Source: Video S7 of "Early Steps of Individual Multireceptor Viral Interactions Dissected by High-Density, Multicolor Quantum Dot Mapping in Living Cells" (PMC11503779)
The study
The authors label three membrane components of living human immature dendritic cells, derived from donor monocytes, with quantum dots and image them together with GFP-tagged virus-like particles (VLPs) by four-color TIRF microscopy, to study the early steps of virus-receptor interaction.

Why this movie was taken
It follows a small membrane region in the presence of HIV-1 VLPs. It is a reconstructed map, not a raw image: each dot is one single-molecule localization. Yellow is DC-SIGN (a receptor that binds HIV-1), magenta is CD44 (a transmembrane glycoprotein), cyan is added recombinant galectin-9, and green is the eGFP-Gag-labeled HIV-1 VLP. Imaging was at 30 Hz for 90 s. Each frame accumulates localizations over a 2 s window, printed at the top; windows overlap, running from 0-2 s to 85.92-87.92 s. Single panel; scale bar 1 µm.

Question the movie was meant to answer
How are the localizations of the three proteins and the VLP arranged relative to one another, and does this change over time?

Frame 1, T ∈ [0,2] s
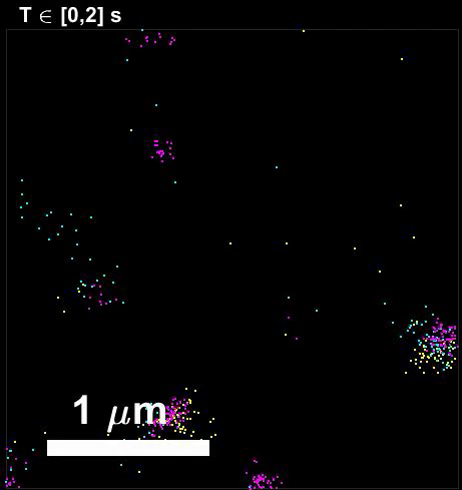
This is the plasma membrane of a living immature dendritic cell, where receptors diffuse, pause and gather in nanoscale domains. DC-SIGN is a lectin that forms tetramers and binds mannose-rich glycans on the HIV-1 envelope. CD44 binds hyaluronan and can couple to cortical actin, and galectin-9, added from outside, can crosslink surface glycoproteins. The experiment asks whether these three share territory with one another and with HIV-1 VLPs, and whether that arrangement lasts or shifts over seconds.

In this first 2 s, the membrane is already patchy. Two regions, each a few hundred nanometres across, hold CD44, DC-SIGN and galectin-9 together. The proteins overlap only partly there: CD44 is packed densely and much of the DC-SIGN lies to one side. Elsewhere CD44 is confined almost alone in spots of about 150 nm, while galectin-9 spreads along a looser track that meets a sparse mixed patch, perhaps because it is more mobile there. Isolated DC-SIGN localizations between patches may be brief detections of moving receptors.

Since one quantum dot can be localized many times in 2 s, a dense cluster may be a few confined molecules rather than many. I cannot make out a distinct VLP cluster, so no viral contact can be assigned yet.

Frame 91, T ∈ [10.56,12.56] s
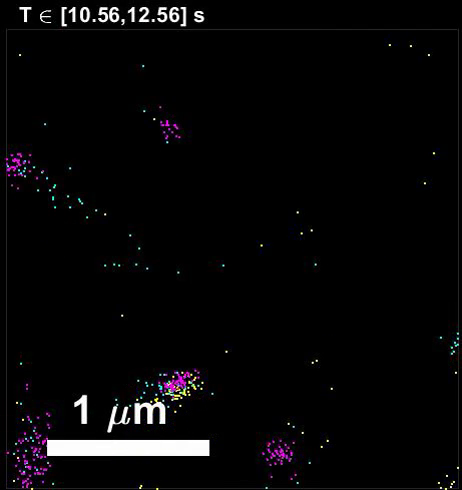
The patches mostly persist while moving together. Over about 10 s, the central mixed patch and the two compact CD44 spots shift roughly 0.15–0.2 µm in a similar direction, toward the top and slightly right. Free diffusion would scatter them independently, so they probably ride on moving membrane or cortex, though stage drift would look the same. The mixed patch at the right margin probably drifted out of the region rather than dissolving, and CD44 and galectin-9 entered or enlarged along the left margin.

The central patch keeps its internal order, with CD44 as a dense core, DC-SIGN on one flank and galectin-9 mostly on the other. DC-SIGN's distance from that core fluctuates between about 0.06 and 0.13 µm, so it is loosely held beside CD44 and has not settled closer. By contrast, the sparse CD44–galectin-9 patch lost its CD44 and thinned within about 5 s, leaving scattered galectin-9, as expected of weakly held molecules. Galectin-9's looser track now leads to a CD44 cluster. A single faint VLP detection at about 6 s, roughly 0.6 µm from the central patch, does not recur, so this reorganization cannot be tied to virus.

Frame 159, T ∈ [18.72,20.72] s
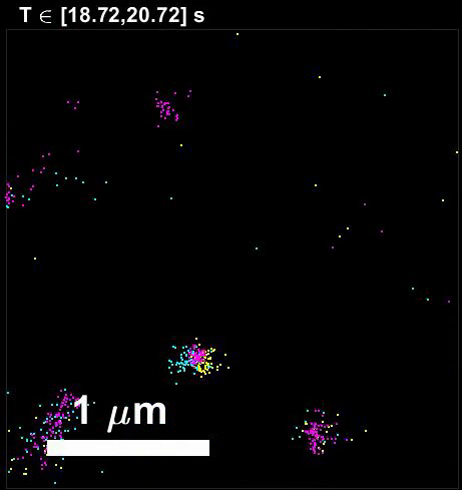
The central domain holds together while travelling about 0.2 µm, and its internal order sharpens: galectin-9 lies on one flank, CD44 forms the core and DC-SIGN lies on the other flank. The three mix more midway, then separate again, suggesting neighbouring molecules wobbling inside a shared confinement zone rather than one fused complex. A colour-registration error should offset every patch alike, and the others lack this order.

The lower-right CD44 spot changes most. Held almost alone earlier, CD44 gains a loose fringe of DC-SIGN and galectin-9 from about 17.5 s, so the domain may be capturing passing molecules, perhaps through galectin crosslinking.

The lower patches move up and rightward, the upper CD44 spot goes up and slightly left, and the left-margin cluster shifts downward. This weakens stage drift as the sole explanation and favours local membrane or cortical movement. Meanwhile the galectin-9 track thins, and sparse CD44 appears near the left margin, probably mobile molecules. With no clear VLP cluster, none of this can be assigned to viral contact.

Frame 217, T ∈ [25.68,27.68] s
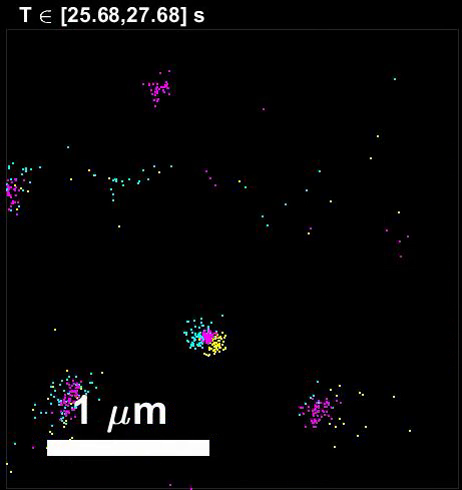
The central domain tightens and its three proteins separate more cleanly. CD44 condenses into a core under 0.1 µm wide, DC-SIGN packs against one side and galectin-9 stays looser on the other. The order holds throughout the interval, so these are probably tethered neighbours, perhaps only one or a few labelled molecules each, whose confinement has tightened.

The lower-right CD44 domain behaves differently. DC-SIGN forms a loose arc along its right side, then disperses without entering the core, while galectin-9 dwindles. This weakens my capture idea: DC-SIGN seems to skirt this domain, as it does briefly beside the upper CD44 spot. The lower-left mixed patch compacts from a streak, and galectin-9 repopulates its track and the left-margin CD44 cluster, so its earlier thinning was temporary.

The three compact domains all rise about 0.12–0.15 µm, and the left-margin cluster no longer moves downward, making a shared drift component more plausible than I suggested. Still no distinct VLP cluster.

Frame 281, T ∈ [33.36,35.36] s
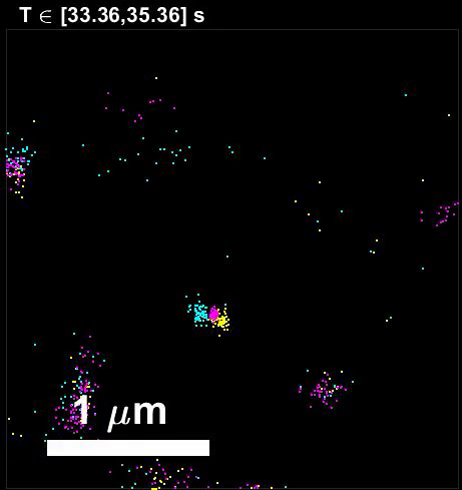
The membrane domains now diverge in stability. The central domain stays tightly confined while its neighbours loosen. Galectin-9 compacts and separates slightly from the CD44 core, and DC-SIGN still abuts the opposite side, favouring neighbouring tethered molecules over one mixed complex.

DC-SIGN sweeps into the upper CD44 spot and the membrane below it at about 29.5–33 s, then leaves. CD44 there subsequently scatters, perhaps because its confinement weakened, though the sequence does not show that DC-SIGN caused it. The lower-left mixed patch stretches into a streak about 0.6 µm long, probably as its confinement loosens or shifts. A few DC-SIGN and galectin-9 localizations now fall within the lower-right CD44 domain, so DC-SIGN is not strictly excluded as I suggested.

The central, lower-right and left-margin domains rise about 0.15 µm, and a mixed patch enters from below, supporting shared drift.

VLP signal appears briefly around 29–30 s at three separate points, each roughly 0.5–0.6 µm from the central domain, with no visible receptor recruitment. They could be one fast-moving particle, several particles or false detections.

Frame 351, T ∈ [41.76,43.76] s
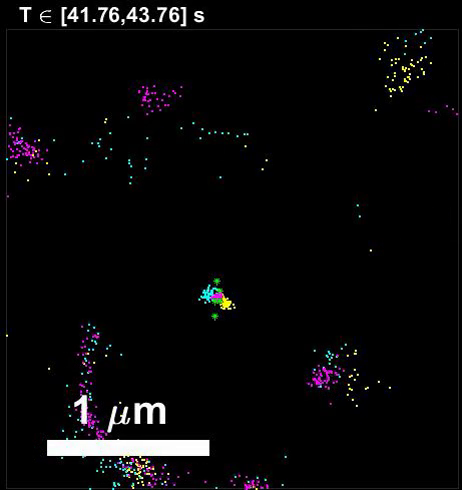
HIV-1 VLP signal now gathers at the central domain, the first credible viral contact here. Sparse detections appear within about 0.15 µm from roughly 35–37 s, recur, then become stronger and more numerous from about 40 s. Most now lie over the CD44 core, between galectin-9 and DC-SIGN. The VLP probably met a pre-existing receptor platform, because the three proteins held this order long before the signal appeared; a particle already there but too dim or too far from the coverslip to detect is also possible. The scattered VLP positions could reflect loose tethering or imprecise eGFP localization.

The proteins keep their order and tighten further as the VLP arrives, each one's spread falling by a fifth to a third, with no clear inflow of receptors. This continues a trend that began well before detection, so the VLP need not cause it. Elsewhere, DC-SIGN collects in a loose patch about 0.3 µm wide far from the VLP, so DC-SIGN clustering does not require detected virus. DC-SIGN again skirts the lower-right CD44 domain, with galectin-9 along its upper edge. The upper CD44 spot regathers intermittently, so its earlier scattering was a fluctuation, not a lasting loss of confinement.

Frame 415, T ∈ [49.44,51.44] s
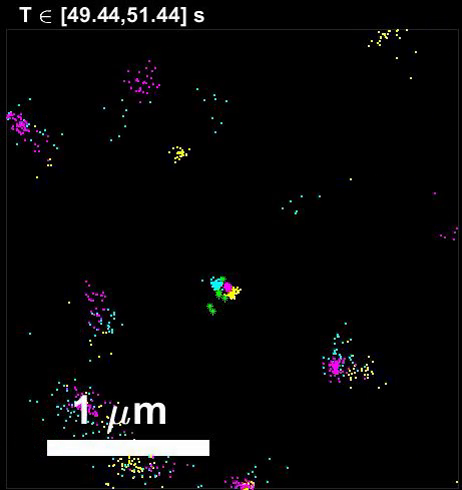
The VLP stays associated with the central receptor domain, but loosely and intermittently. Its signal is absent from about 42.5 to 45 s, returns as a scatter of positions around all three proteins by about 45–46 s, thins, then recurs. A tethered particle wobbling near the membrane would do this, as would dim eGFP that is poorly localized. Lone detections 0.3–0.5 µm away could be noise or other particles.

Galectin-9, CD44 and DC-SIGN keep their order and tight confinement, so about 10 s of recurrent contact brings no visible receptor recruitment or remixing.

The gain in partners happens without detected virus. At the lower-right domain, DC-SIGN to the right of CD44 and galectin-9 above it both roughly double their localizations, so this DC-SIGN neighbour is more lasting than the passing "skirting" I described; more molecules, or more frequent detection of a few, could do this. The domain shifts about 0.09 µm with the central one, consistent with common drift. The distant DC-SIGN patch loosens and leaves, while a compact DC-SIGN spot appears below the upper CD44 spot at about 51 s, through arrest or quantum-dot blinking. The lower-left streak separates into two mixed patches.

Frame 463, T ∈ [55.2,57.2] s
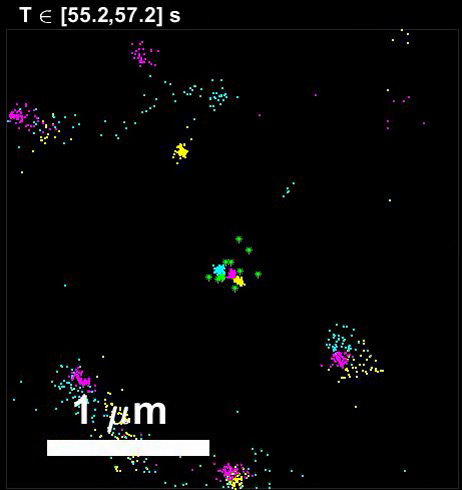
The VLP nearly drops out of detection and then returns to the same receptor domain, as a weakly tethered or dim particle would. Only one or two faint positions remain from about 51 to 54 s. The signal then builds beside galectin-9 and scatters up to about 0.2 µm away, and still the three proteins keep their order and compactness.

Away from detected virus, the upper lower-left patch disperses, while CD44 in the patch beneath it condenses, with galectin-9 around it and DC-SIGN trailing below. Thus CD44 can become more confined without detected VLP. DC-SIGN below the upper CD44 spot tightens and barely moves, although that CD44 spot rises about 0.17 µm and the central domain about 0.08 µm, so shared drift cannot explain all the motion.

DC-SIGN now lies below or to the right of CD44 in several domains, weakening my dismissal of colour misregistration. Their differing separations and galectin-9's variable side still argue against a uniform offset alone.

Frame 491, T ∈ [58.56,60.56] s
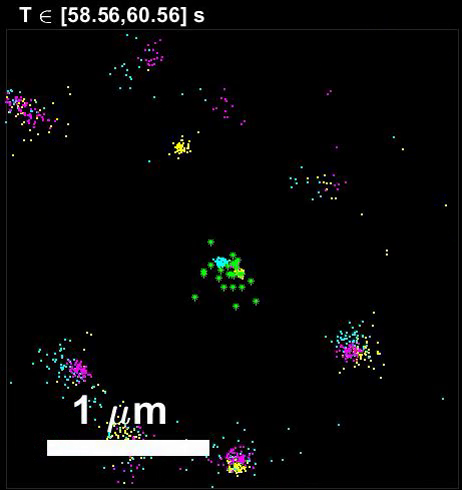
The VLP stays at the central receptor domain, and its signal shifts across it. Detections sat mainly beside galectin-9, then gather from about 57 s over DC-SIGN and CD44, roughly doubling in number, with outliers 0.2 µm or more away. The particle may be shifting within loose contact, but imprecise eGFP localization could do the same. Galectin-9 and DC-SIGN stay compact and keep their spacing as they rise together by about 0.05 µm. CD44 seems to fade, but VLP markers overlie it, so I would not infer its loss.

The clearer mixing occurs away from detected virus. Around the lower-right CD44 domain, DC-SIGN draws inward until it overlaps the core's edge, so these neighbours share more territory than before. A sparse galectin-9 patch above and right of the VLP gains DC-SIGN and CD44 in the last second or so, perhaps a transient meeting of mobile molecules. The galectin-9 track thins again as sparse CD44 appears where its densest part lay. Receptor co-gathering therefore does not require a detected VLP here.

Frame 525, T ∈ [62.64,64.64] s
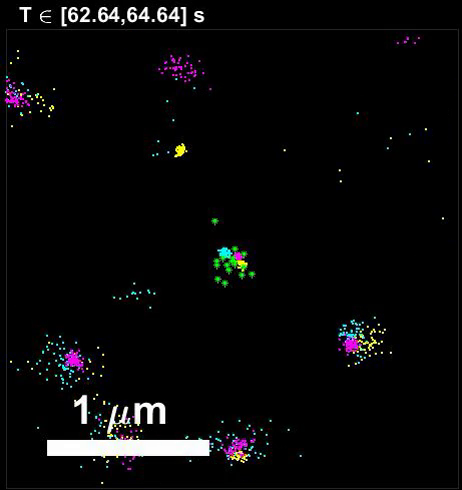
The VLP stays at the central receptor domain with fewer detections and a narrower scatter, their average distance from its centre falling from about 0.15 to 0.1 µm. They gather beneath galectin-9, then spread among the three proteins. Similar narrow scatters occurred in earlier contacts, and with only about ten detections per window, chance could produce this, so firmer binding cannot be inferred. CD44 reappears as a dense core, so its apparent fading was indeed markers drawn over it. The proteins keep their order and rise together about 0.06 µm, still without recruitment.

Elsewhere, co-gathering proves short-lived. The sparse mixed patch above and right of the VLP disperses by about 61–62 s, fitting a chance meeting of mobile molecules. At the lower-right domain, CD44 compacts while DC-SIGN retreats slightly, partly reversing its recent overlap. The upper CD44 spot and the scattered CD44 beside it converge into one patch about 0.25 µm wide as galectin-9 leaves, so CD44 here shares one wide, loosely bounded zone. DC-SIGN below it tightens and stays put while the other domains rise, so it is probably anchored independently. A loose galectin-9 streak appears about 0.6 µm from the VLP, without reaching it.

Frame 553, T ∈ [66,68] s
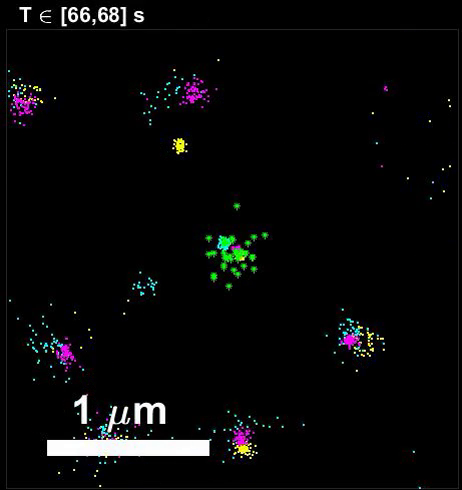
The VLP remains at the central receptor domain, and its scatter widens again. Detections stay gathered until about 66 s, then roughly double in number and spread over about 0.4 µm, some now lying on galectin-9. Scatter that narrows and widens within seconds fits loose tethering or poor eGFP localization better than a stepwise strengthening of contact. The three proteins keep their order, with no visible recruitment.

Away from detected virus, the patch near the bottom develops a similar arrangement. DC-SIGN condenses beneath the CD44 while galectin-9 thins to a loose fringe above, so virus is not needed for such compact neighbours. The galectin-9 streak gathers within about a second into a patch roughly 0.15 µm wide, probably by confinement, yet comes no nearer the VLP.

The upper CD44 spot moves about 0.17 µm down and right while the central domain rises about 0.05 µm, so it has local motion beyond shared drift. Galectin-9 appears beside it from about 65–67 s. Near the upper-right margin, DC-SIGN gathers loosely then disperses, as mobile receptors would.

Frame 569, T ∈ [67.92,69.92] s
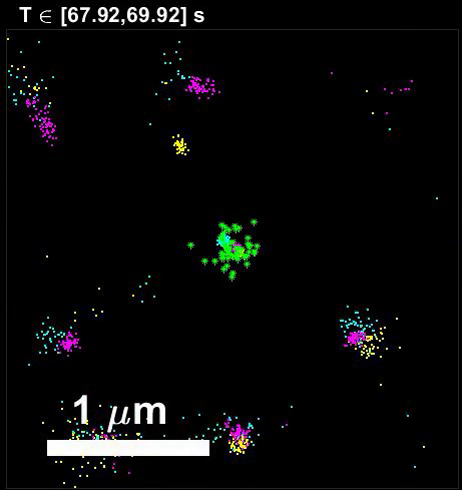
CD44 at the upper-left margin leaves its mixed patch in what looks like a hop between confinement zones. At about 68.5–69 s it begins to be localized roughly 0.2 µm down and to the right, and most later detections gather there. The streak is thus a record of both positions within one 2 s window. DC-SIGN and galectin-9 mostly stay behind and loosen, so the three were probably neighbours rather than a bound complex, although a second CD44 quantum dot blinking on could look similar.

The VLP remains at the central domain, still scattered over about 0.4 µm, with galectin-9, CD44 and DC-SIGN in their usual order and no visible recruitment. The nearby galectin-9 patch fades in place to a few detections without approaching the VLP, through blinking, detachment or rapid departure.

In the bottom patch, DC-SIGN loosens and overlaps the lower edge of CD44, so their earlier sharp separation was temporary. CD44 in the left patch compacts beside galectin-9.

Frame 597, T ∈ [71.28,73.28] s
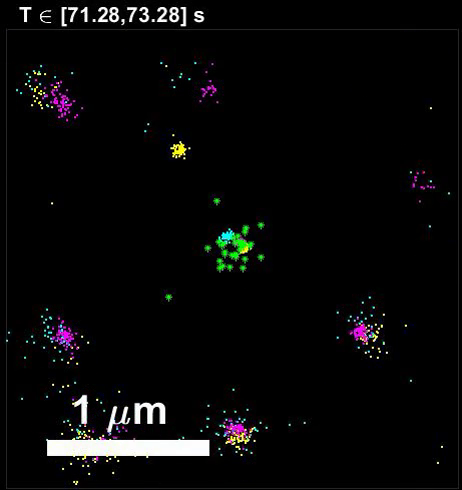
CD44 and its neighbours in the upper-left patch come back together. CD44 spreads into a broad zone, then shifts about 0.18 µm up and to the right. DC-SIGN and galectin-9 regather alongside it from about 71 s, roughly halving their separation from CD44. My hop between confinement zones therefore overstates a lasting separation: these molecules more likely explore adjoining, loosely shared territory, perhaps on moving membrane.

The VLP stays at the central domain. Its detections drop by roughly half by about 70–72 s, then partly recover over CD44 and DC-SIGN, as with a dim or loosely held particle. Galectin-9 and DC-SIGN remain compact and ordered, so neither change in signal alters the platform.

Away from detected virus, the upper CD44 spot dwindles in place, through blinking, loss or departure, while the DC-SIGN below it tightens, supporting independent anchoring. Galectin-9 overlaps the left CD44 cluster more as both loosen, but thins at the lower-right domain, so galectin-9 association varies locally.

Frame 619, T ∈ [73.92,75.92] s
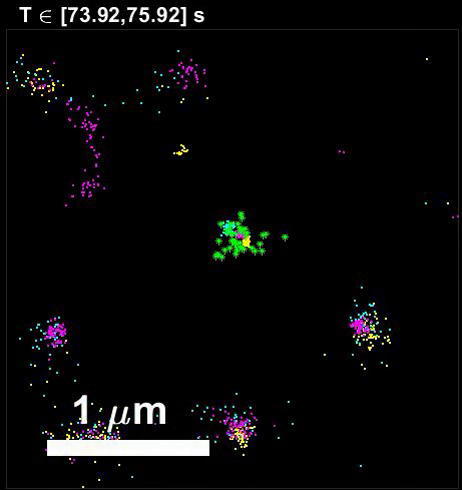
CD44 leaves the upper-left patch and explores toward a second CD44 site. From about 73.5 s, CD44 is localized in formerly empty membrane roughly 0.6 µm below the patch, while CD44 is still seen in the patch. Then, from about 74.2 s, the patch's own CD44 is found 0.15–0.25 µm lower for over a second, while its DC-SIGN and galectin-9 stay behind. A narrow, curved trail of detections bridges the two. Positions near the two ends alternate within a quarter of a second instead of running in order along the trail, so two labelled molecules exploring adjoining territory fit better than one in directed transit. The second one's origin is unclear: blinking on or arrival from outside the evanescent field are both possible.

The isolated DC-SIGN spot stops being detected at about 74 s without moving. This suggests quantum-dot blinking or internalization rather than lateral escape. The upper CD44 spot regains localizations and shifts about 0.15 µm up and left, so its dwindling was temporary.

The VLP stays at the central domain, with detections now overlying galectin-9 more. The galectin-9–CD44–DC-SIGN order survives a shared rise of about 0.05 µm, and the exploring CD44 does not join it.

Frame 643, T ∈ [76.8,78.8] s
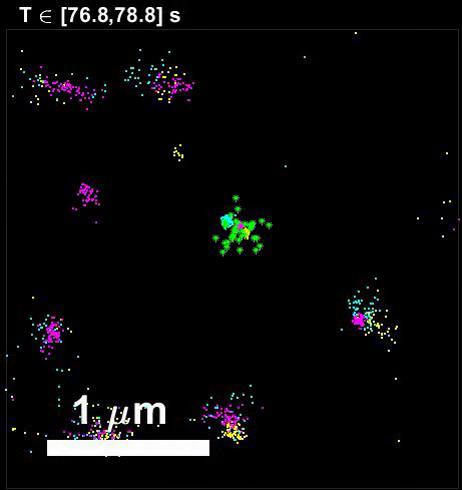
CD44 returns to the upper-left patch while the second CD44 stays at its site below. The trail between them stops being filled after about 75.4 s, and by about 76 s CD44 is again localized among the patch's DC-SIGN and galectin-9, spreading into a streak about 0.4 µm long, as loosely confined molecules would. The three proteins there thus part and rejoin within about 2 s, without detected virus. CD44 at the lower site drops out for less than half a second, then tightens to roughly 0.15 µm. Separate but adjoining territories explain this more simply than exchange of one molecule between two zones.

The isolated DC-SIGN spot reappears within about 0.03 µm of its old position, which favours blinking over internalization and supports anchoring. DC-SIGN and galectin-9 also gather around the upper CD44 spot as it shifts about 0.1 µm down and left, so mixing again needs no detected virus. At the lower-right domain, CD44 condenses, with galectin-9 above and DC-SIGN to the right.

The VLP stays loosely scattered over the ordered central domain, still without visible recruitment.

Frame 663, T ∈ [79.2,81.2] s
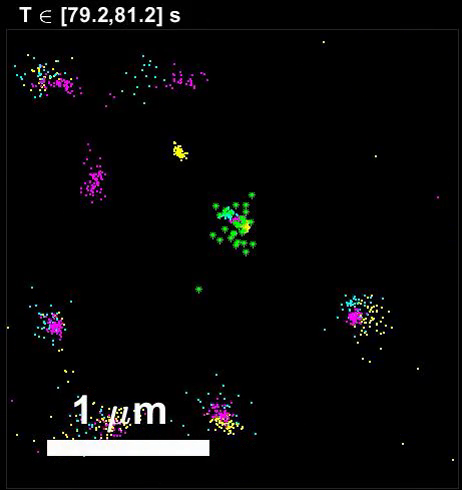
CD44 at the brief confinement site starts to explore outward again. It stays compact until about 80 s, then spreads into a streak about 0.35 µm long, reaching up toward the upper-left patch. The path does not visibly connect, so this supports loosely bounded territory more than a completed exchange. In that patch, CD44 draws back from its long streak while DC-SIGN and galectin-9 gather on its left, so these neighbours regain proximity without detected virus.

The mixing at the upper CD44 spot proves transient. DC-SIGN disappears from it by about 80 s, and CD44 and galectin-9 thin. The isolated DC-SIGN spot instead yields many more localizations in the same place, as an anchored quantum dot leaving a blinking phase would.

The VLP stays scattered over the central domain, with one detection about 0.4 µm away that may be noise. Galectin-9, CD44 and DC-SIGN rise together by about 0.04 µm in their usual order, still without visible recruitment.

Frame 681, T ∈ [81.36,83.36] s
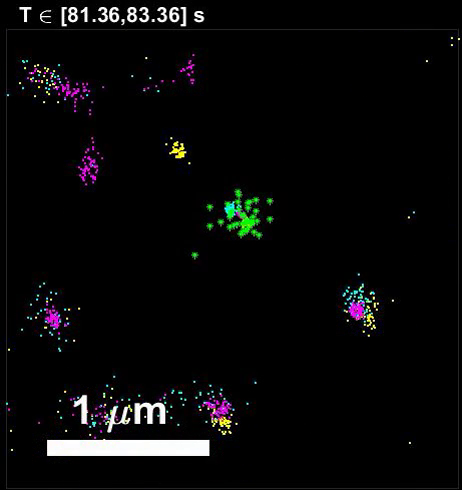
The VLP stays on the central receptor domain, and its detections concentrate more over the DC-SIGN side while others still scatter about 0.2 µm away. DC-SIGN and CD44 are no longer distinguishable there from about 82 s, but a companion rendering of the same domain still outlines both beneath the VLP markers, so they are covered rather than lost. That the two remain adjacent gives no sign of new engagement. Galectin-9 stays compact as it rises about 0.04 µm.

The clearest reorganization again occurs without detected virus. At the lower-right domain, DC-SIGN draws in from a loose spread to a narrow band against the CD44 core while galectin-9 becomes denser above, so neighbours here tighten and loosen reversibly. CD44 from the upper-left patch extends downward toward CD44 at the brief confinement site, which rises about 0.09 µm. A gap of about 0.15 µm remains, so exchange is possible but unseen.

The lower-left patch loses much of its DC-SIGN as galectin-9 spreads more widely, while the isolated DC-SIGN spot remains anchored.

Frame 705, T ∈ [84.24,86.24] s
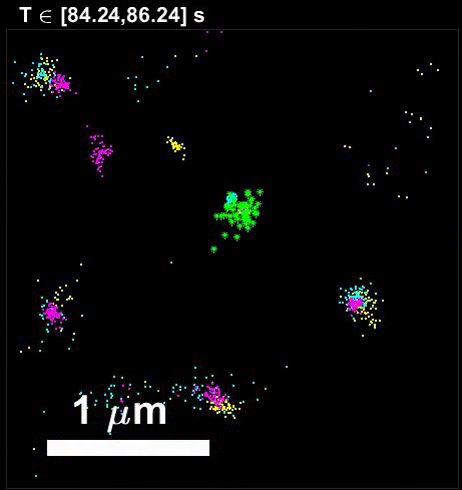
The VLP remains on the central receptor domain. Some outlying detections drop away, narrowing the scatter from nearly 0.5 to about 0.35 µm, but similar narrowing reversed earlier, so stronger binding cannot be inferred. Galectin-9 stays compact at the edge as it rises about 0.07 µm; VLP markers largely cover CD44 and DC-SIGN.

CD44 in the upper-left patch withdraws its downward extension and compacts beside DC-SIGN and galectin-9 by the last window. CD44 at the lower site persists throughout and shifts about 0.1 µm up and right. The two keep separate positions while detected together, further supporting two labelled molecules in adjoining zones.

DC-SIGN appears from about 84 s as a sparse trail over more than 0.5 µm toward the upper right, as mobile receptors would, without reaching the VLP. At the lower-right domain, DC-SIGN loosens again while galectin-9 overlaps the CD44 core more, so partners vary independently. The upper CD44 spot fades as a few localizations appear at the top margin, probably from departure.

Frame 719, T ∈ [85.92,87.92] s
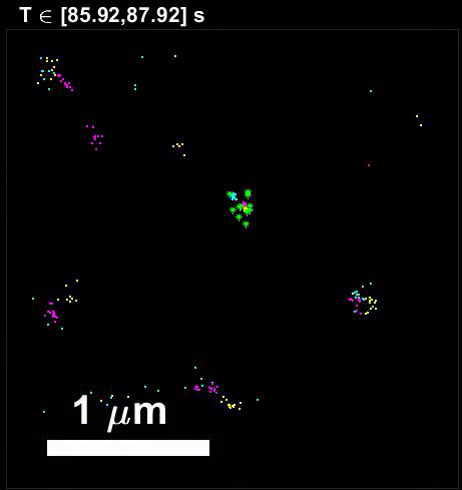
The membrane domains probably have not dissolved. Localizations of all four labels thin together across the whole region, and almost no new ones appear after about 86.5 s, so the data probably ended there and these windows are running out of detections. Receptor loss or VLP release would not empty every domain at once. The narrower VLP scatter, now about 0.2 µm, is likewise no evidence of tighter binding.

What remains is effectively a shorter snapshot. With fewer VLP markers on top, CD44 and DC-SIGN reappear side by side at the central domain, with galectin-9 about 0.1 µm away, so they had been covered, not lost, and their order outlasts about 45 s of recurrent VLP association. Over that time the VLP's average position moved about 0.6 µm along with galectin-9, staying within about 0.1 µm of it, which supports real attachment to this moving membrane rather than to the glass. CD44 is still detected at both upper-left sites, supporting two separate molecules. Overall, this VLP associates with a pre-existing receptor platform without visible recruitment, while domains without detected virus remodel just as much.

